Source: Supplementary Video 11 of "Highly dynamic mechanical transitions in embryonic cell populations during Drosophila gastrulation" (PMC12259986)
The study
The authors use line-scan Brillouin microscopy to map the material properties of cells in living Drosophila embryos during gastrulation, and ask which cell components might contribute to them.

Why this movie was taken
It is part of the live examination of microtubules in the mesoderm around ventral furrow formation. The embryo is untreated and expresses EB1-GFP (grayscale), which labels growing microtubule plus ends; the line also carries a membrane marker, Gap43-mCherry, not shown here. Single panel: a cross-sectional view of the ventral side, outer (apical) surface at the top, from a deconvolved spinning-disk volume, resliced and max-projected over 20 slices. The large bright spots are centrosomes. The yellow dashed rectangle, seen in the first frame, marks the sub-apical area (under the apical surface) of central mesodermal cells used for measurement. The printed clock runs from -1 to 15 min, about 1 min per frame; 0 is the onset of ventral furrow formation. Scale bar probably 25 µm, as in the matching figure.

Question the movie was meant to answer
How is the EB1-GFP signal arranged in the sub-apical region of the central mesodermal cells, and does it change over this period?

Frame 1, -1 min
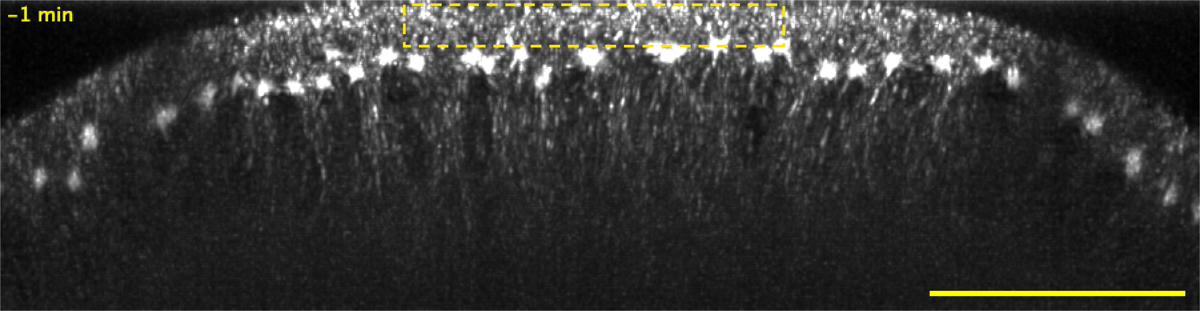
The ventral epithelium of the newly cellularised embryo is still a smooth, convex sheet, a minute before its central mesodermal cells begin to fold inward. In other work on this tissue, these tall columnar cells contract apical actomyosin, flatten and constrict their apices, then lengthen and shorten as the furrow sinks. Their interphase microtubules are known to run mostly along the apical-basal axis, with many minus ends near the apical side and plus ends growing basally, plus an apical network. EB1 binds only the growing plus end, so EB1-GFP reports where microtubules are polymerising, not the total or stable polymer.

Two populations are already distinct. Between the surface and the centrosomes, a layer roughly 5 µm deep (if the bar is 25 µm) holds densely packed puncta without an obvious common direction. Below the centrosomes, sparser plus ends form streaks along the cells' long axis, threading past darker gaps that are probably nuclei; they fade with depth, though light scattering likely contributes. The centrosomes line up at a similar depth across the central cells, consistent with interphase cells with apically placed centrosomes.

The experiment asks whether the sub-apical microtubules reorganise as the cells change shape, making them a candidate contributor to changing cell material properties. This frame is the baseline.

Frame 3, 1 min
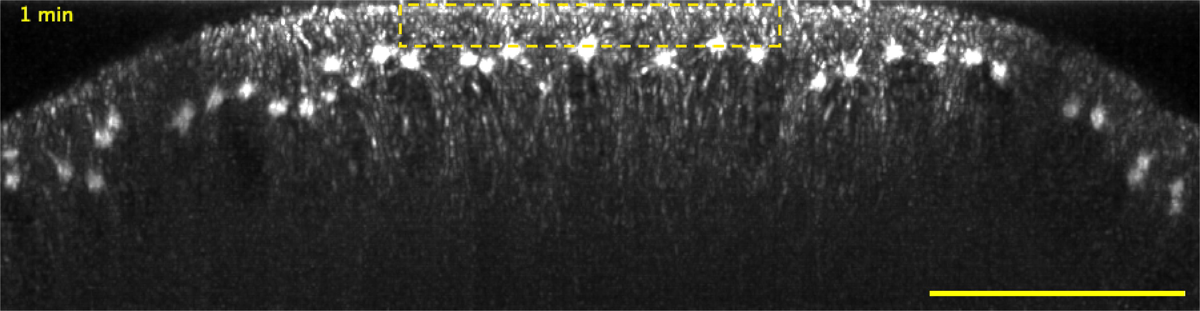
The mesoderm has just passed furrow onset, and its shape has barely changed: the central surface has not indented, though it lies close to the upper edge of the view. Known early steps, actomyosin recruitment and uneven apical constriction, could already be under way, but EB1-GFP does not report them. The cells flanking the measured region have probably begun to shift inward, since their centrosomes sit about 1 µm nearer the midline on both sides. The central centrosomes hold their level, whereas a group on one flank lies about 2 µm deeper; there, plus ends form longer apical-basal streaks between surface and centrosomes. Movement of the cell contents could explain this, but so could different cells entering the projected slab.

In the central sub-apical layer, microtubule growth remains dense and mostly punctate. Any hint of alignment or dimming is within flicker, as EB1 comets turn over in seconds. Below it, plus ends still run along the cells' long axis. Furrow onset therefore does not require a visible collapse or rebuilding of this network.

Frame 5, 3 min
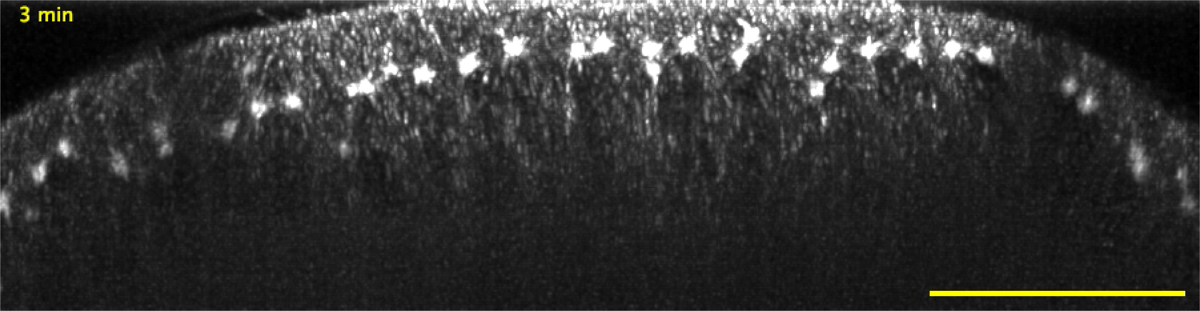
The flanking cells are now converging on the ventral midline, and the faster-moving flank has begun to flatten: its apical surface has dropped by about 1-2 µm since the last note. No groove is visible, although the most central apices lie at the upper edge of the view, where a small dip would not show. Flanking centrosomes move inward steadily, by about 4-5 µm on one side and 1-2.5 µm on the other, and those nearest the midline shift much less. This fits constricting central apices pulling in their neighbours, although the asymmetry could include a slight roll of the embryo.

On the faster-moving flank, several centrosomes also sink as they approach; a faint one ends roughly 14 µm below the surface. This continued descent favours the earlier idea that cell contents are moving, though some centrosomes may still leave the projected slab. Apical constriction is known to drive cytoplasm basally, so passive carriage is likely.

The central sub-apical layer keeps dense, mainly punctate plus ends, with apical-basal streaks below. A few micrometres under the surface the comets lean somewhat more toward the cells' long axis than at onset, but with comet turnover this is only a hint of reorganisation.

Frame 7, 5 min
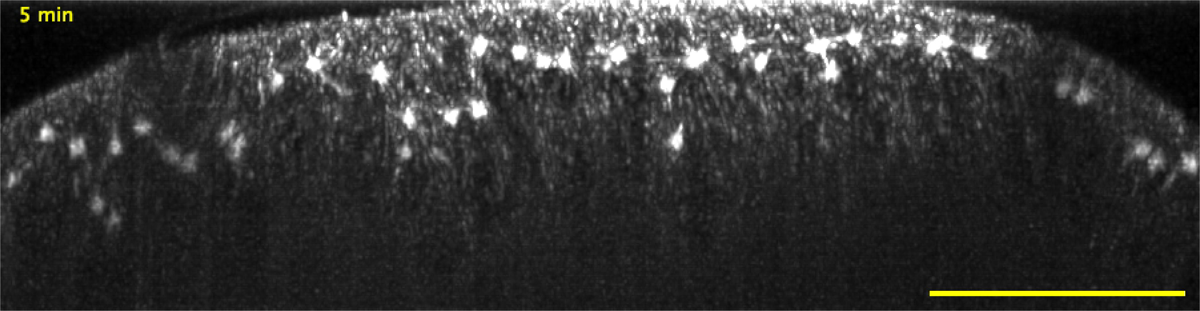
Convergence toward the midline is now markedly one-sided, and the faster-moving flank is carrying its contents basally as well as inward. Several of its centrosomes travel roughly 5 µm toward the midline and about 3 µm deeper, while those on the opposite flank move about 1 µm or less. The flattening of that flank's apical surface spreads toward the middle, where it has dropped by about another 1 µm, but it slopes evenly without a groove. Unequal apical constriction could do this, but a slight embryo roll would also contribute.

The single tier of centrosomes has broken up on that flank: a group now lies about 10 µm below the surface, with others much shallower nearby. The descent can be followed and fits basal cytoplasmic flow. The shallow ones appear abruptly, as does a deep one near the midline, so some probably entered the projected slab.

Plus ends below the deep centrosomes form oblique or curved streaks, suggesting that microtubules tilt with the cells. The central sub-apical layer still holds dense, mainly punctate plus ends, so growth there continues without clear rearrangement.

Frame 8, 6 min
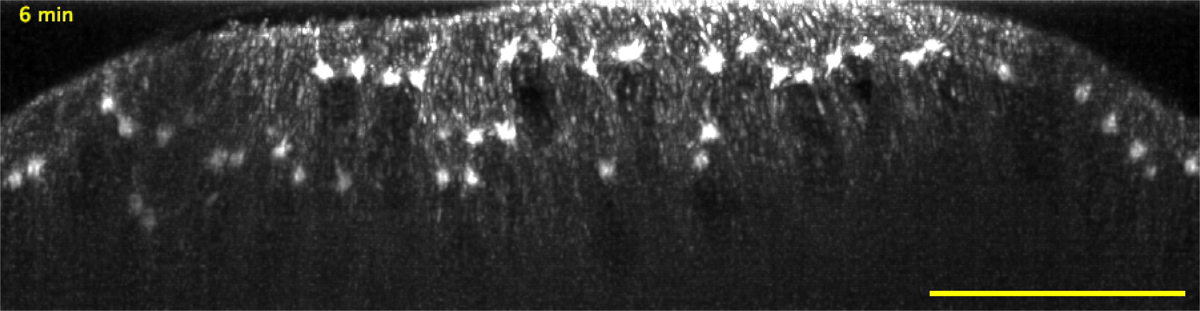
The faster-moving flank is still speeding up: several of its centrosomes advance about 3.5-4.5 µm toward the midline in one minute, whereas those at the opposite edge barely move. Some central centrosomes also shift about 1-3 µm the same way, so a roll or sideways drag of the sheet probably adds to convergence.

The deep group from the last note can be followed as it moves about 2-3.5 µm inward and 2 µm deeper, while neighbours nearer the surface sink less. This supports basal carriage of cell contents, to different extents between cells. Other deep centrosomes are harder to match and may have entered the slab.

The apical surface on the faster side has dropped by at least another 1 µm toward the middle, so a stretch about 20 µm wide is now nearly flat instead of convex. No groove is visible, but constriction or a roll has clearly begun to reshape the sheet. Between the shallow and deep centrosomes, growing plus ends run along the cells' long axis, much as they already did at that depth. Dark gaps, probably nuclei excluding EB1, stand out beneath several shallow centrosomes. Central sub-apical growth remains dense, with perhaps more short apical-basal streaks, but one frame cannot separate this from comet turnover.

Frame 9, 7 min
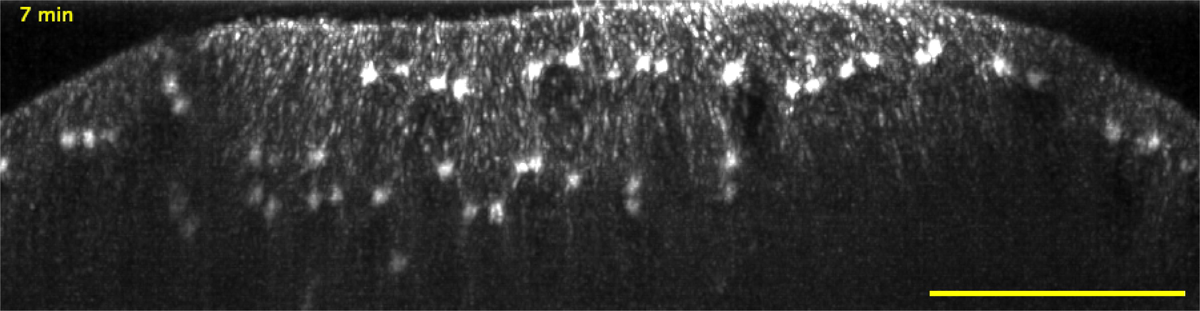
The ventral mesoderm is now shortening across its width while its contents move inward and basally faster. Centrosomes on the faster flank advance about 4.5 µm in this minute, those nearer the middle about 2-2.5 µm, and those on the opposite side about 1 µm or less. A roll alone would not close the gaps between them, so convergence is real, though a roll may add to it.

Several deep centrosomes sink about 3 µm, up from 2 µm, and some shallow central ones now drop 1-2 µm. This fits basal displacement of cytoplasm by apical constriction, spreading into the middle. The flattened apical surface extends further inward, where it drops by about 1 µm, while its outer edge rises slightly; the faint dip between them is the first sign of a groove.

Growing plus ends still fill the sub-apical layer, and roughly 3-7 µm below the central surface they are now mostly oriented apical-basally, where they had little common direction at the start. Only the outermost 2-3 µm stays mixed. As centrosomes sink, more streaked growth lies above the deepest ones, so the apical-basal array reaches closer to the surface rather than collapsing.

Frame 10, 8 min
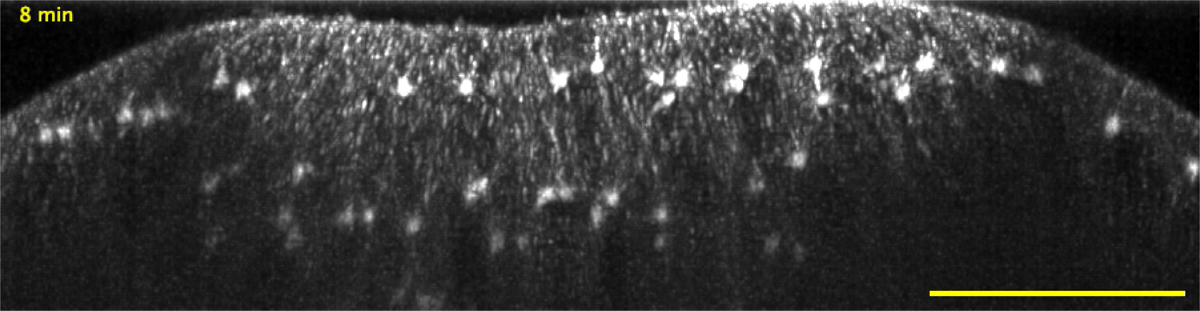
The ventral furrow has begun to fold: a shallow groove, about 1 µm below its shoulder on the faster flank, now dips over that side. By the likeliest matches, centrosomes on that flank advance 4-6 µm, those on both sides of the groove about 2.5-3 µm the same way, and those at the opposite edge almost nothing. The shared shift suggests roll or sideways drag. Measured from the groove, the two flanks close in by similar amounts, so much of the one-sidedness is probably this shared movement, and the true midline probably lies nearer the groove.

Cell contents keep moving basally. Deep centrosomes sink another 2-3 µm, shallow ones near the groove about 1 µm, widening the gap between the tiers, as expected if cells lengthen to different extents as their apices constrict. Between them, EB1-GFP comets form parallel apical-basal streaks, some tilted. Depths beyond about 7 µm already had such order before folding; what persists from the last frame is that it now also extends to within about 3 µm of the surface. Sub-apical growth stays dense, with no clear loss.

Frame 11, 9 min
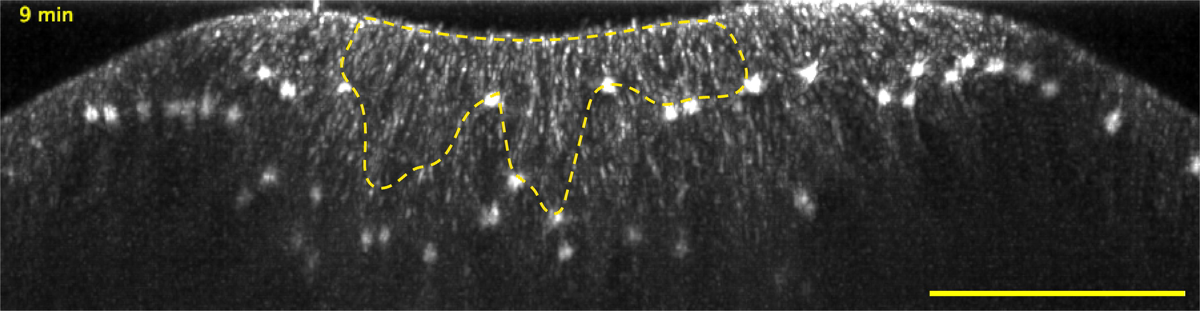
The furrow is now deepening: its groove sinks a little under 1 µm in this minute while the shoulder on the left flank rises, leaving it about 3 µm below that shoulder and spread across the constricting domain. The groove also shifts about 4 µm away from the left flank, so sideways drag or roll is still carrying it. The authors' outline is centred near the groove, supporting it as the mesodermal midline. The left flank keeps arriving at 4-5 µm per minute, while the opposite edge hardly moves.

Basal transport continues: many deep centrosomes sink another 2-3.5 µm, and some shallow ones near the groove drop 1-3 µm. The outline traces the surface above and follows staggered centrosomes below, so the sub-apical compartment reaches about 6 µm deep in some places and over 15 µm in others, as expected of unequally lengthening cells.

Within this deepened compartment, growing plus ends are mostly parallel apical-basal streaks, and beside the groove some tilt with their apical ends toward it. Much of its depth lay below the centrosomes before and was already aligned there; closer to the surface, alignment is well above that at onset. Sub-apical puncta look slightly dimmer, but one frame cannot establish loss.

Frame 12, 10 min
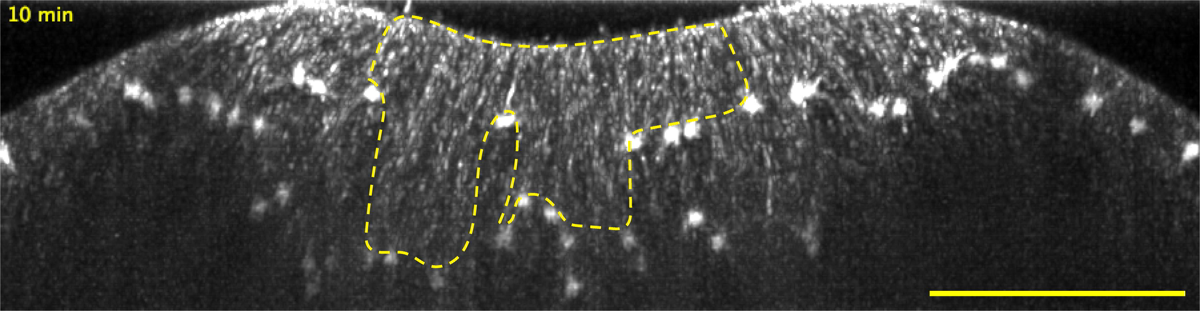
The furrow keeps deepening, and the drive is becoming less sideways and more basal. The groove sinks by a little under 1 µm. Centrosomes on the left flank slow to about 3 µm inward, while those just beyond the groove stop drifting sideways and drop about 2 µm almost straight down. The outermost centrosomes on the right flank, nearly static until now, probably make their first move: about 2 µm toward the midline and upward along the curve. The shared roll or drag has therefore weakened, although the groove itself still shifts about 3 µm, and basal movement now spans the constricting domain.

Deep centrosomes sink another 2-4 µm, and the outlined sub-apical compartment reaches about 24 µm in places, as expected of cells lengthening around roughly constant volume.

Growing plus ends fill this longer space with mostly parallel apical-basal streaks. One long, broken streak on the right probably marks several comets along a shared bundle, and another extends apically from a shallow centrosome. Central puncta look sparser and dimmer than in the flanks, for a second frame, which could mean less growth or similar growth spread through longer cells. Growth clearly persists.

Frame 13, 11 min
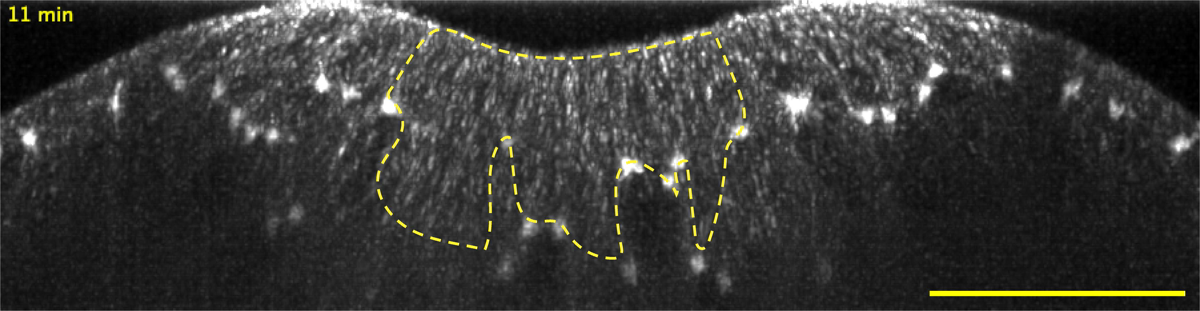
The furrow is now closing from both sides, with the mesoderm's contents pushed basally across its full width. The groove sinks about 1 µm more and shifts sideways by only about 1 µm. The left flank continues inward at roughly 2-3.5 µm, while more of the right flank joins its outer cells and moves 1-2 µm toward the midline. This fits a shared roll or drag fading to leave convergence from both sides.

Centrosomes right of the groove drop about 2.5-3 µm, some possibly more, and several deep ones sink 3-4.5 µm. Even the shallow ones are now being carried down, so lengthening probably extends to cells near the edge of the constricting domain.

Growing plus ends remain mostly parallel to the cells' long axis, with those on the left tilting apically toward the groove. The two prominent long streaks from the last frame are gone, so they were transient growth. Central comets are sparser and dimmer than in the flanks for a third frame, which strengthens the trend, but dilution through longer cells or greater imaging depth could still contribute.

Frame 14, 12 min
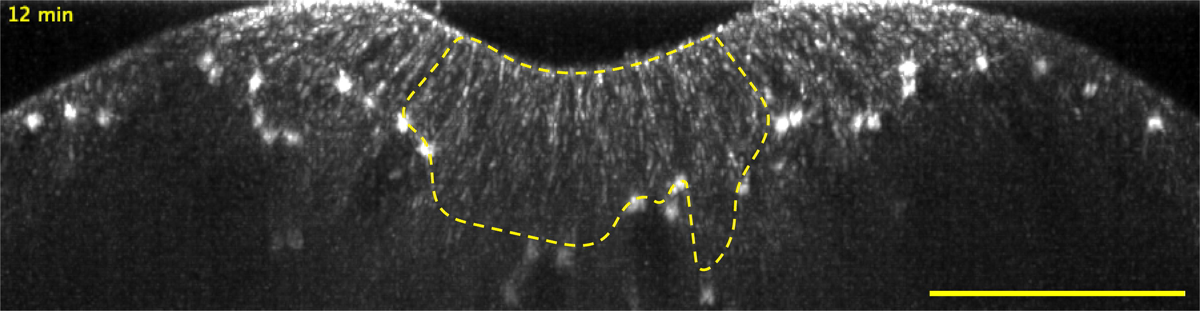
The furrow is entering a faster, more symmetric phase of invagination. The groove sinks about 1.5 µm, roughly 7 µm below its shoulders, and both flanks now converge: about 1.5-3.5 µm on the left, and 1-3 µm on the right. Outer centrosomes on the right also rise toward the crest, so neighbouring tissue is probably being drawn along the curved surface toward the opening.

Central centrosomes sink faster than the groove, mostly 2-4 µm. One at the right border drops about 5 µm if it is the same one. The cells thus still appear to be lengthening. The outlined domain narrows at its surface by about 2 µm but stays wide below, consistent with wedge-shaped cells.

Growing plus ends now form a fan, near-vertical under the groove and tilted apically toward it at both sides, so growth follows the cells' changing axes. Central comets remain sparser and dimmer than flank comets, especially deep down. Dilution, imaging depth or reduced growth could each contribute, but the network has not collapsed.

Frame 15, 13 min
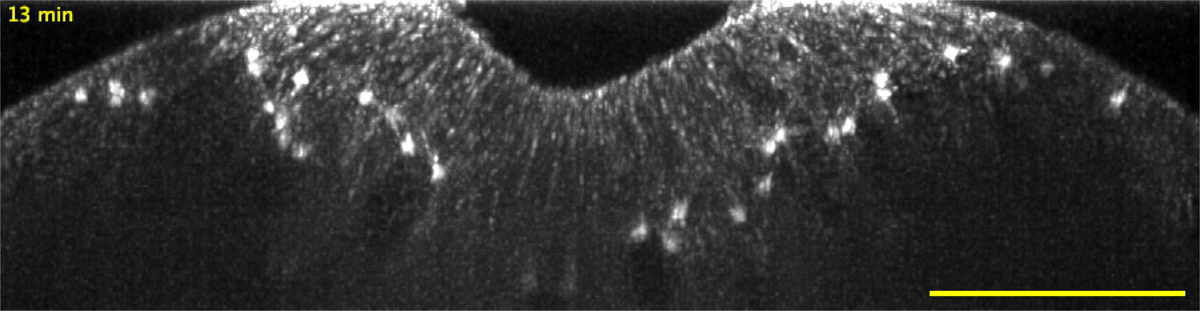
The furrow is now invaginating quickly and from both sides: the groove sinks about 2.3 µm in this minute, its fastest step so far, and its opening at the top of the view narrows by about 3-5 µm. Outer centrosomes on the left travel about 4.5 µm toward the midline and those on the right about 3-4 µm, many rising over the crest. Those nearer the groove move inward only 1-2.5 µm but sink about 2 µm. The flanking epithelium is thus flowing over the shoulders into the fold.

Several trackable central centrosomes drop 2.4-3.3 µm, close to the groove itself, so lengthening above them has nearly stopped and the cells' apical parts are probably descending with their contents. This resembles the known switch from lengthening to rapid internalisation (PMC8896829), but basal ends are not visible.

Growing plus ends keep their fan, strongly tilted along both walls. Central comets fade further with depth, but so do the deepest centrosomes, so light loss probably contributes alongside dilution or reduced growth.

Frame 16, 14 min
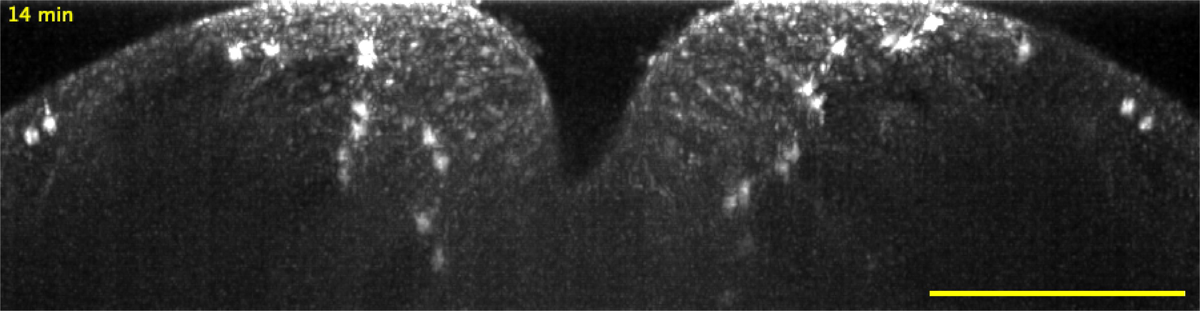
The furrow snaps inward: its groove sinks about 8 µm in this minute, nearly four times the previous step, and changes from a broad cup to a steep V as its mouth narrows by about 5 µm. This supports the switch to whole-cell internalisation suggested in the last note. In other work, the fast phase accompanies mesoderm cells shortening apical-basally, but their basal ends and the deepest central centrosomes are out of view, so shortening cannot be tested here.

Neighbouring epithelium pours in from both sides. By the likeliest matches, outer centrosomes advance roughly 9-12 µm on the left and 6-9 µm on the right, many rising toward the crest, while those nearer the fold sink about 5-8 µm.

Along the walls, growing plus ends persist as puncta and short oblique streaks, probably following cells whose apices now face the groove. The central fan has nearly faded, but its cells have plunged so deep that light loss cannot be separated from reduced microtubule growth.

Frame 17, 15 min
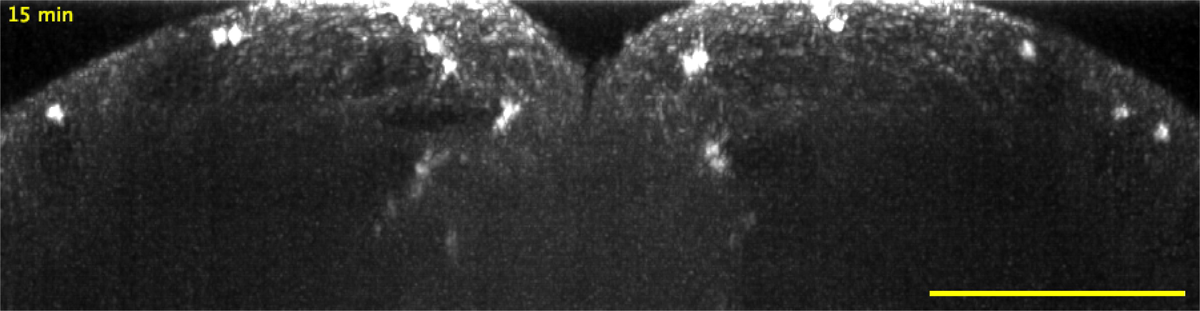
The furrow is now closing over the internalised mesoderm. Its walls, an open steep V a minute ago, meet about 5 µm below the crests, leaving a small notch above a slit that can be followed only several micrometres deeper. The slit's apparent end is shallower than the former groove tip, probably because the apposed walls hide the lumen rather than because the fold rebounded.

By the likeliest matches, centrosomes on both flanks move about 7-12 µm toward the midline, while the outermost show little net movement. At this speed, some identities are uncertain.

In the left wall, a dark, probably nuclear gap lies sideways, with a centrosome pair on its midline side, as expected if that cell's apex now faces the seam. Several centrosomes carry short EB1-GFP rays, so microtubules still grow from them. Resolved comets are sparse beside the seam, but the central cells are too deep to tell whether their growth has fallen. Earlier frames therefore support realignment of growing microtubules with stretching cells more firmly than their loss.

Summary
The Drosophila mesoderm folds when its cells change shape together; in other work, apical actomyosin contraction drives this, but EB1-GFP does not report it. From -1 to 6 min no groove is visible, but flanking centrosomes move toward the midline, and from 3 min some sink. By then the apical surface on the faster flank has also begun to drop, and by 6 min a stretch about 20 µm wide has flattened. Early one-sidedness probably includes embryo roll or sideways drag: once the groove forms, it shifts sideways by about 4 µm per minute at first, slowing to about 1 µm by 11 min, while the right flank starts to converge at 10 min. A faint dip appears at 7 min, a groove at 8 min, and by 12 min it lies about 7 µm below its shoulders. Central centrosomes sink faster than the surface until about 12 min, consistent with cells lengthening as apical constriction displaces cytoplasm basally. At 13 min surface and contents descend at similar speeds. The groove then plunges about 8 µm at 14 min, and its walls meet by 15 min as neighbouring epithelium flows in. Throughout, microtubules keep growing wherever comets can be resolved, and their visible orientation follows the cells' changing axes.

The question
The movie answers this partly. At -1 min, sub-apical plus ends form a dense, mainly punctate layer about 5 µm deep, without an obvious common direction, while comets more than about 7 µm below the surface already run apical-basally. About 3-7 µm below the central surface, alignment is only hinted at and fluctuates from 2 to 6 min, then becomes clear by 7 min and holds through 13 min: an index from 0 (no apical-basal preference) to 1 rises from about 0.1 to 0.4-0.5. The outermost 2-3 µm stays mixed. Two changes therefore combine: order spreads apically, and sinking centrosomes place already aligned regions inside a sub-apical compartment that reaches 15-24 µm at 9-12 min. Streaks later fan toward the groove at angles other than vertical, so axial blur alone does not explain them. The change in arrangement is clear for growing ends. A change in amount is not: from 9-10 min, central comets look sparser and dimmer than in the flanks, but dilution and light loss could contribute, and by 14-15 min the cells are too deep to judge. EB1 cannot show total or stable microtubules, nor can this movie show mechanical effect.

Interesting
1. Centrosomes sink to very different depths (5-12 min). Neighbouring cells may constrict or lengthen unequally, or centrosomes may lose apical anchoring. Sinking is well supported; the cause is uncertain, and projection mixes cells. Tracking centrosomes, membranes and nuclei in 3D, with and without apical myosin activity, would separate these.

2. Growing ends fill the space above sunken centrosomes (9-12 min). Minus ends may remain apical, or centrosomes may send microtubules apically. In the fly salivary gland, Katanin is proposed to release centrosomal microtubules, whose minus ends apical Patronin anchors (PMC8253823), but whether mesoderm does this is not shown here. I am confident of persistent growth, not its origin or direction. Second-scale EB1 imaging with a Patronin marker, plus centrosome ablation, would test this.

3. Order spreads toward the apical surface while the cells' contents move basally, rather than sharpening everywhere. Elongation may passively orient microtubules, as cell shape does in the fly epidermis (PMC5093320), or aligned bundles may help cells lengthen. The association is fairly firm, causality unknown. In the paper's companion movie, one colcemid-treated embryo still had a shallow open groove at 24 min, whereas the control had closed by 18 min; this suggests microtubules matter, but not which array or step. Blocking constriction should prevent alignment if it is passive; acute local depolymerisation would test whether lengthening needs microtubules.

